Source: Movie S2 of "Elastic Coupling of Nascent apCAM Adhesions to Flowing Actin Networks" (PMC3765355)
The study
The authors place 2 µm polystyrene beads coated with the cell adhesion molecule apCAM on growth cones of cultured Aplysia bag cell neurons, hold them with optical tweezers, and measure bead motion and force.

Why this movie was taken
It shows the cyclic trap-and-release assay. One bead on a growth cone is held in a stationary trap for a set time, the trap is switched off for about 30 s while the unrestrained bead is recorded, then the bead is pulled back to its initial position with a force clamp and the cycle repeats. Successive holding times are 10, 5 and 20 s; printed labels give the holding time and the phase (e.g. 'hold', 'retrapped'). Single-panel DIC, no fluorescent marker; the red cross marks the optical trap. No drug is mentioned for this movie, so the cell is presumably untreated. Field of view 20 x 20 µm; total elapsed time 1370 s; many stored frames are repeats.

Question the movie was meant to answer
How does the bead behave while held and after the trap is switched off, and does this differ with holding time?

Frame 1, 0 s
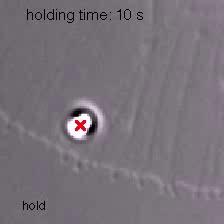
The growth cone of an Aplysia bag cell neuron has spread a thin, actin-rich lamella, and its peripheral domain fills most of this view. In these growth cones, actin generally assembles at the leading edge and is drawn rearward by myosin II contraction and the push of polymerization, a retrograde flow of several micrometres per minute. Here the leading edge runs as a ruffled border with short protrusions, and the linear ridges running back from it are most likely filopodial actin bundles, whose orientation suggests that flow is directed away from the edge.

The bead presents apCAM, an immunoglobulin-family adhesion molecule related to NCAM, which can bind apCAM on the neuron's surface. From other work, clustered apCAM becomes linked to the flowing actin, so a bound bead can be dragged rearward. The trap opposes that drag, and each release will test how firmly the receptors are coupled to the network, and whether this depends on how long they were restrained.

At the start of the 10 s hold, the bead sits about 2–3 µm behind the edge, nearly centred on the trap mark. The cell is therefore not visibly displacing it yet, although one frame cannot show whether apCAM bonds have formed or how fast actin is flowing.

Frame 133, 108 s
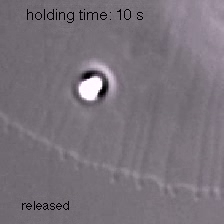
The growth cone carries the apCAM bead rearward whenever the trap is off, in two successive releases after 10 s holds. By 54 s and again by 108 s the bead has moved about 3.4 µm from its held position, away from the leading edge at a steady, directed pace near 5 µm/min, whereas free diffusion would make it wander. Fine relief in the surrounding peripheral domain drifts rearward at about 4.5–5 µm/min over the same time, so the bead is travelling with the retrograde flow and its apCAM receptors are probably linked to actin with little slip. On other growth cones, N-cadherin beads that escape a trap likewise move at the speed of actin flow [PMC6946565].

The edge barely shifts, implying that actin assembly there roughly balances the flow.

Between releases the growth cone offered almost no resistance: the bead was retrapped at about 61 s and was back in the hold by 64 s. The apCAM–actin linkage formed during the first hold was therefore strong enough for free transport but let go or slipped within seconds of being pulled, then re-engaged for the second release. The bead–receptor bonds may have survived throughout, but DIC cannot show which link yielded.

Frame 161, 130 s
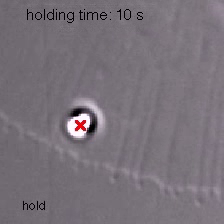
The growth cone's grip on the apCAM bead withstands the trap's pull for several seconds, then yields. Retrograde flow was still carrying the free bead rearward at 112 s. When the trap came on by 115 s, the bead shifted a few tenths of a micrometre toward the edge, probably elastic give in the membrane, receptor linkages and actin. It then crept rearward again until 123 s, more slowly than when free, although the trap centre stayed about 1 µm on the edge side. The force clamp followed the bead, so the flow was dragging it against a roughly steady load.

After 123 s the bead travelled nearly 4 µm toward the edge within about 7 s, several times faster than the flow. Holding and then suddenly yielding points to load-bearing bonds failing together rather than steady viscous slip, most likely between apCAM and actin, though bead–receptor bonds could have broken instead. At 130 s the bead is held near the trap centre, showing no sizeable rearward drag yet.

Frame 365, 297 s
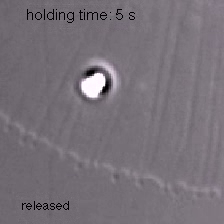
The growth cone now holds the apCAM bead far longer under load than before. The preceding hold is labelled 10 s but runs for about 22 s of movie time, and during it the bead crept 0.3–0.45 µm rearward against the trap, showing that receptors were already pulling on flowing actin. After release, the bead again moved rearward at about 5.6 µm/min. Once retrapped at 186 s, it was hauled about 3.4 µm further from the edge by 237 s, with the trap centre about 0.7–1.1 µm on the edge side. It then slipped 0.4 µm edgeward, caught again for about 7 s, and gave way by 252 s. The earlier grip yielded after roughly 8–10 s, so this one, lasting about 62 s, suggests more or better reinforced receptor–actin links, perhaps because the hold was longer, though chance remains possible.

Rearward travel slowed before the slip while relief elsewhere in the peripheral domain kept flowing near 5–6 µm/min. Slipping links therefore explain the slowing better than slower flow.

After the next hold, of 5 s, the bead moved rearward about 2.7 µm between 269 and 297 s, near 6 µm/min overall but faster than the surrounding flow in the last 10 s. Even brief restraint leaves enough coupling for rearward transport. Whether this younger contact bears load as well remains untested.

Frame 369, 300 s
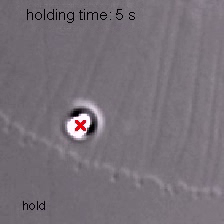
The growth cone gives up the apCAM bead almost at once when the trap pulls after this 5 s hold. By 298 s the retrapped bead had already moved about 1.5 µm toward the leading edge, and by 300 s it had covered nearly 4 µm and was centred in the trap. That is over ten times the speed of its rearward transport, with no visible pause.

The very first contact, at 61 s, also gave way within seconds, whereas the next two bore load for about 8–10 s and about 62 s. This contact was likewise strong enough to carry a free bead but not to sustain opposing force. Probably few receptor–actin links had formed, enough to overcome the small drag on an unrestrained bead; which link failed remains unclear. This weak grip follows the strongest one, arguing against simple strengthening with total contact time. It also follows the shortest full hold so far, but one trial could reflect chance bond failure. The edge stays in place, so the loss of grip appears local to the bead.

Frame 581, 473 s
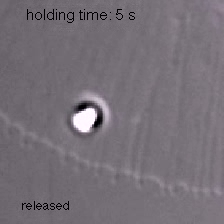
The growth cone takes up the apCAM bead after each 5 s hold, but how well it resists the trap differs from cycle to cycle. Between 306 and 357 s the free bead moves rearward near 4.4 µm/min, matching the surrounding flow. Retrapped at 360 s, it is gripped for about 17 s and carried a further 0.8 µm rearward against a trap offset near 1 µm, until the contact gives way by 379 s. A 5 s hold can therefore build a load-bearing contact, so the abrupt failure at 298 s was not typical of every short hold.

The next contact fails in two steps. Retrapped at about 415 s near 3.7 µm from the holding site, the bead slips some 1.7 µm edgeward, is caught again, and moves slightly rearward under load until about 423 s before being lost. The catch suggests that new receptor–actin links can form during a slip. The following contact, retrapped at 460 s, is lost within about 2–3 s.

The free bead moved at nearly 8 µm/min on average at 387–413 s, and faster still at 450–457 s, when surrounding relief flowed near 5 µm/min. Flow alone does not account for such bursts; their cause is not visible. Meanwhile the edge stays put while the actin ridges rearrange, so the network keeps turning over.

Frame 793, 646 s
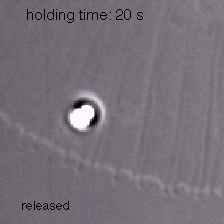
The growth cone carries the apCAM bead rearward after each of three further holds labelled 5 s, covering about 2.4 µm at 473–502 and 531–559 s, and a full 3.7 µm by the third retrapping at about 616 s. Average speeds of about 5–6.5 µm/min show no slowing, so repeated loading neither exhausts nor visibly damages the transport machinery; receptors probably reconnect to moving actin after each rupture.

These grips all fail quickly under load. The bead is already being pulled edgeward when retrapped at 511 and 570 s, and is back in the hold within about 3 s. The middle contact fares no better although its hold lasted about 10–12 s. At 617 s the trap centre lies about 1 µm on the edge side, an offset that the strongest contact resisted for about a minute, yet by 621 s the bead is back in a new hold, now of 20 s. By 646 s it has been released again and begins to move rearward. Transport after 20 s has therefore only just started, and its resistance to the trap remains untested.

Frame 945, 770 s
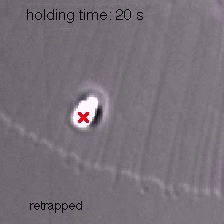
The growth cone transports the apCAM bead rearward after 20 s holds and now resists the trap each time it is pulled, if only for about 10–15 s. From 646 to 680 s the free bead moves at roughly 5 µm/min, and after the next release, between 722 and 756 s, near 6 µm/min. These speeds resemble most of those after 5 or 10 s holds and are close to the flow of surrounding relief, so actin flow probably sets the pace once the receptors are coupled.

Retrapped at 683 s, the bead is not lost at once. The contact carries it about 1 µm further rearward by 695 s, at nearly the flow speed and with the trap centre 0.8–1.1 µm on the edge side, then gives way by 700 s. The following contact does the same more briefly: from 758 to 768 s the bead creeps about 0.3 µm rearward under load. Four of the six contacts after 5 s holds were lost almost immediately, so longer restraint may help load-bearing links form, although the best 5 s contact lasted about 17 s.

In the hold between these two grips the bead stays near the trap centre, so flow past the contact is probably slipping and transmitting little force.

At 770 s the contact is yielding again: the bead has moved more than 2 µm edgeward in about 2 s, and its image is stretched along its path, probably by rapid motion during exposure.

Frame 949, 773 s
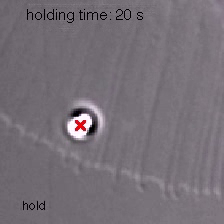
The growth cone has lost its load-bearing grip on the apCAM bead, confirming that the contact was yielding at 770 s. In under 3 s the bead moves more than another 1.3 µm toward the leading edge, at least five times faster than flow carried it rearward, and it is now round and centred on the trap in a new hold. The return looks uninterrupted, as expected if the remaining bonds no longer resist the trap much, probably because most receptor–actin links have let go. Bead–receptor rupture would look the same.

This contact resisted the trap for only about 10–12 s, similar to the previous 20 s contact and well short of the strongest grip so far, whose preceding hold also ran for about 20 s despite its 10 s label. Similar holding times can therefore give very different grip lifetimes; chance in how many links form probably matters too.

The edge and nearby actin ridges stay in place, so failure remains local. With no visible offset from the trap, the flow is probably slipping past the contact until receptors re-engage.

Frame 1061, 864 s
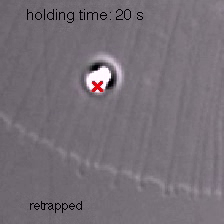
The growth cone now holds the apCAM bead against the trap for tens of seconds after a 20 s hold. During the hold the bead crept 0.2–0.3 µm rearward from the trap centre, an early sign that receptors were engaging flowing actin. Once free, it was carried away at roughly 5 µm/min between 793 and 829 s.

After retrapping, the contact bears load from 832 s through 864 s, with the trap centre 0.7–1.1 µm on the edge side for nearly all of that time. The bead does not simply slow down: it advances at about 4–5 µm/min, slips back 0.2 µm at about 843 s, advances again, slips 0.3 µm at 854–859 s, and then barely gains. Surrounding relief keeps flowing rearward at about 4–4.5 µm/min, so the net slowing comes from the contact rather than from slower flow. Receptor–actin bonds are probably breaking and re-forming, each small slip being caught before the whole contact fails.

The previous two 20 s contacts failed within about 10–15 s, so grip lifetime varies widely at a fixed holding time. One durable contact cannot separate reinforcement from chance.

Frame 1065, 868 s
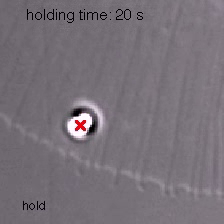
The growth cone's grip on the apCAM bead fails abruptly after resisting the trap for about 32 s. The bead springs roughly 2.5–3 µm toward the leading edge within a couple of seconds, its image stretched by the motion, and by 868 s it has covered about 4.4 µm and sits centred in a new hold. The trap offset has nearly disappeared during the jump, so the contact no longer carries appreciable load.

Small caught slips followed by sudden release suggest a cascade: as some receptor–actin bonds break, the rest carry more force, sometimes re-form in time, and finally fail together. The steady surrounding flow argues against a local halt in actin movement, but bead–receptor rupture would look similar.

This grip outlasted the earlier 20 s contacts but not the strongest one, which followed a hold of similar true length, so lifetimes vary widely even when restraint is alike. The edge and actin ridges show no visible disruption, leaving a largely intact network for receptors to re-engage.

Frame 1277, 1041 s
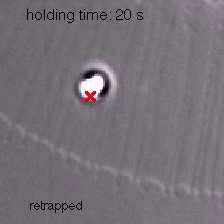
The growth cone links the apCAM bead to flowing actin in three successive cycles after 20 s holds, but two of its grips are brief. Between 888 and 925 s the free bead moves rearward near 5.5 µm/min. Retrapped at 927 s, it resists for only about 3–5 s and is back in the hold by 935 s.

During that hold the bead creeps about 0.2 µm rearward of the trap centre by 954 s, suggesting that receptors had begun to engage the flow. It is then released and covers more than 3 µm between 957 and 979 s, at about 9 µm/min, roughly twice the speed of the surrounding relief. Flow alone does not explain that pace, and its cause is not visible. This fast-moving contact is also weak: it is pulled back as soon as it is retrapped at about 981 s, reaching a new hold by 983 s. Speed of free transport is therefore no guide to load-bearing strength.

After the next hold the free bead moves rearward at about 5.7 µm/min. It is retrapped at 1037 s near 3.6 µm from the holding site and is still in place at 1041 s, with the trap centre nearly 1 µm on the edge side, so the contact is bearing load. The edge remains in place, and unloaded transport shows no sign of fatigue.

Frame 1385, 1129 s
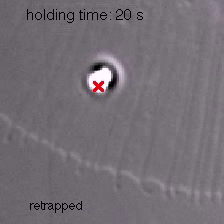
The growth cone lets one apCAM grip fail, rebuilds it during a 20 s hold, and is now bearing load again. The contact retrapped at 1037 s was short-lived: it began to yield at about 1045 s, after some 5–8 s under load, and the bead was back in the hold by 1050 s. Once free, the bead travels rearward between 1069 and 1103 s, steadily near 6 µm/min, so receptors have reconnected to flowing actin with their usual efficiency.

The new contact carries load from 1106 s through 1128 s. It first moves rearward at about 5 µm/min, close to the unloaded pace, reaching about 4.7 µm from the holding site by 1123 s. It then stalls and slips back about 0.3 µm, while the trap offset eases from about 1.1 to 0.6–0.8 µm. Relief elsewhere in the peripheral domain keeps flowing at over 4 µm/min and the load has not risen, so partial slip of receptor–actin bonds is the likely reason for the stall. Successive 20 s contacts still differ widely in durability, supporting a strong role for chance.

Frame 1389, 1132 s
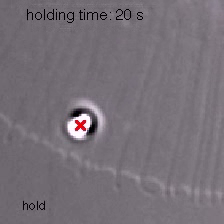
The growth cone has lost its grip on the apCAM bead after bearing the trap's load for about 22–24 s. The bead jumps about 2 µm toward the leading edge within about 2 s, its image stretched along the path, and has travelled roughly 4.5 µm by the time it sits in the new hold. The trap offset disappears during the jump, so the contact no longer transmits much force.

This lifetime falls between the brief 20 s contacts and the one lasting about 32 s. As in that longer grip, rearward advance gave way to a small edgeward slip just before rupture, here without a rise in trap offset. That favours loss of some receptor–actin bonds followed by collective failure. Failure at the bead surface cannot be excluded.

The edge and actin ridges remain in place, so the rupture is local. The bead is nearly centred, showing no sizeable drag from the flow yet.

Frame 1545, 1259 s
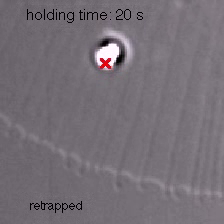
The growth cone has built a durable grip on the apCAM bead and hauls it rearward against the trap at nearly its unloaded speed. The free bead moved near 4.7 µm/min between 1152 and 1194 s. Retrapped by 1196 s, it continued without a pause at about 4.4 µm/min until 1257 s, with the trap centre 0.7–1.1 µm on the edge side. It reached about 8 µm from the holding site, the furthest of any cycle so far. Surrounding relief flowed at about 5 µm/min, so the bead lagged only slightly and many receptor–actin links probably shared the load with little slip. Earlier contacts had stalled or slipped at around 4–4.7 µm from the holding site, which this bead passed without hesitation, so no fixed barrier or slow zone lies there.

The grip is now beginning to yield. By 1259 s the bead has dropped back more than 1 µm from its furthest point, to about 6.8 µm, with no slowing beforehand. Unlike the contacts that slipped in small steps before failing, this one gave little warning.

At about 62 s under load, this matches the longest earlier grip, and both followed holds of about 20 s. That fits strengthening with longer restraint, although other 20 s contacts failed within seconds.

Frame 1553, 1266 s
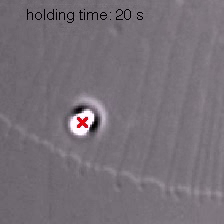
The growth cone's grip has now failed completely, after bearing the trap's load for about 62 s. From about 6.7 µm behind the holding site, the apCAM bead moved roughly 2.3 µm toward the leading edge by 1262 s, its image stretched along its path, then about 4 µm more by 1265 s, over ten times faster than flow carried it rearward. The trap offset fell from about 0.7–0.9 µm to almost nothing during the jump, so few bonds still resisted.

Steady loaded transport passed into failure within a few seconds, which fits a cascade in which the first receptor–actin bonds to break overload the rest. Rupture at the bead surface would look similar.

A small relief spot appears in the membrane or cytoplasm just rearward of where the bead had been and drifts slowly further rearward. A similar faint spot followed the loss of the other long grip, at about 252 s. It is probably material that the contact had gathered or deformed and that the flow now carries off, but it does not identify which link broke.

The edge and actin ridges remain in place, so even after prolonged loading the rupture is local. Back near its holding site, the bead shows no sizeable drag yet.

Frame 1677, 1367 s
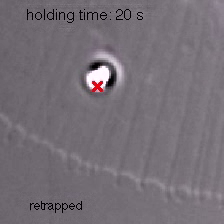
The growth cone has rebuilt a load-bearing grip on the apCAM bead during another 20 s hold, but rearward transport under load has now stalled. Once free, the bead moved near 5 µm/min between 1287 and 1331 s, so receptors again coupled to flowing actin at the usual pace, even after one of the most durable contacts had ruptured.

Retrapped by 1333 s, the bead advanced another 1 µm by 1350 s, near 3.5 µm/min. It then inched to about 4.9 µm from the holding site and slipped back about 0.4 µm by 1367 s. The trap offset stayed around 0.7–0.8 µm, so greater load is not the cause. Relief elsewhere in the peripheral domain kept flowing near 5 µm/min, so receptor–actin bonds are probably breaking and re-forming as actin slides past. During the stall, a faint relief structure emerges from behind the bead and moves rearward while the bead stays put, direct evidence that something at the surface or in the cytoplasm is still being carried past it. Refractive structures travelling with the flow also form beside a bead held in a stationary trap in another movie from this study.

The grip has lasted about 34 s. The relief spot seen at 1266 s drifted further rearward and faded by about 1290 s, as expected of material carried by flow.

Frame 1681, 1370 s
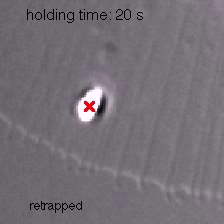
The growth cone's last grip on the apCAM bead fails, after bearing the trap's load for about 35 s. Within 3 s the stalled bead travels about 2.7 µm toward the leading edge, at least ten times faster than flow carried it rearward. Its image is stretched along the path and the trap offset falls from about 0.7 µm to nearly zero, so few bonds still resist. A stall with a small backslip came just before rupture, consistent with receptor–actin links breaking until the remainder let go together.

Small relief structures stay behind, rearward of the bead's former position, as after the long grips lost at 252 and 1262 s. Some had already emerged during the stall, so an unrelated structure is unlikely; they are probably membrane or cytoskeleton gathered or altered by the contact. The edge remains in place.

Across the movie, the bead was carried rearward after every holding time, mostly at 4.5–6 µm/min. Only two of six contacts after true 5 s holds resisted the trap for more than a few seconds, the better one for about 17 s. After holds that really lasted about 20 s, nearly all resisted, and the five longest grips (22 to 62 s) all belong to this group. Longer restraint therefore seems to help load-bearing links form, with large chance variation.

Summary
The growth cone couples the apCAM bead to its rearward-flowing actin, probably through clustered surface receptors, and repeatedly makes and loses this linkage. In all 19 releases the free bead travelled away from the leading edge, mostly at about 4.5–6 µm/min. Fine relief in the surrounding peripheral domain drifted rearward at about 4.5–5 µm/min throughout, so transport by retrograde flow fits better than diffusion, although actin itself is unlabelled. On other growth cones, N-cadherin beads escaping a trap also move at the speed of actin flow [PMC6946565]. Each release ended when the bead had moved about 3.7 µm, after 22–52 s, rather than after a fixed 30 s.

When the trap pulled back, the contact bore load for anything from under 3 s to about 62 s and then failed, sending the bead edgeward within seconds (for example 125–130, 298–300, 864–868, 1128–1132, 1257–1265 and 1367–1372 s). Collective failure of receptor–actin bonds is likely, but rupture at the bead surface would look similar. The two longest grips (186–247 and 1196–1257 s) hauled the bead 7–8 µm from its holding site.

The leading edge stayed almost in place throughout, so assembly probably balanced flow, and each rupture was local. Coupling re-formed in every cycle that followed, without visible fatigue.

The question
The movie answers this in part. While held, the bead stays close to the trap centre, creeping rearward by 0.1–0.3 µm toward the end of many 20 s holds and by up to about 0.45 µm in one hold (139–152 s). Actin flow therefore mostly slips past it, but some pulling force builds during longer restraint. After release the bead moves rearward following 10 s (10–59 s), 5 s (306–357, 470–509 s) and 20 s holds (1069–1103, 1287–1331 s) at similar speeds, with occasional faster runs after 5 s (387–413, 431–457 s) and 20 s (957–979 s). Free transport shows no clear dependence on holding time.

Resistance to retrapping does differ. Printed labels are not always the true holding time: one '10 s' hold lasted about 22 s (130–152 s) and one '5 s' hold about 10–12 s (514–524 s). After true 5 s holds, four of six contacts failed within about 5 s and the best lasted about 17 s (360–377 s). After holds of about 20 s, nearly all contacts resisted, the exception being 981 s, for between about 4 and 62 s. Those after about 10 s range from almost none (570 s) to 8–10 s (115–125 s). With one bead, few cycles and a fixed order, strengthening with restraint is supported but not established, and lifetimes overlap widely.

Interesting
1. Several loaded contacts stalled or slipped back by 0.2–0.4 µm, sometimes caught again, before they ruptured (237–250, 842–864, 1123–1130, 1350–1370 s), without rising trap offset. Surrounding relief kept flowing at its usual speed, so partial loss and re-formation of bonds is more likely than slower flow. The grip at 1196–1257 s gave no such warning. Confidence is fairly high for the pattern, moderate for the mechanism. Fluorescent actin speckles imaged directly beneath the bead would test it.

2. Free transport speed did not predict load-bearing. The fastest free run (957–979 s, about 9 µm/min, nearly twice the surrounding flow) was followed by immediate failure. A few links may suffice against low drag, with more needed against the trap; what drives motion faster than the flow is not visible. Confidence is high for the pattern, low for the mechanism. Varying apCAM density and trap force, with randomized holding times and labelled actin, would test it.

3. Small relief structures appeared just rearward of the bead around several long grips (after 252 and 1262 s, and from 1353 s during the last stall) and drifted rearward. Similar structures form near a bead held in a stationary trap in another movie from this study, where they travel with the flow. They could be membrane or cytoskeleton gathered by the contact and shed into the flow. Confidence is moderate. Membrane dye, labelled apCAM and labelled actin, with a non-adhesive control bead, could identify them.

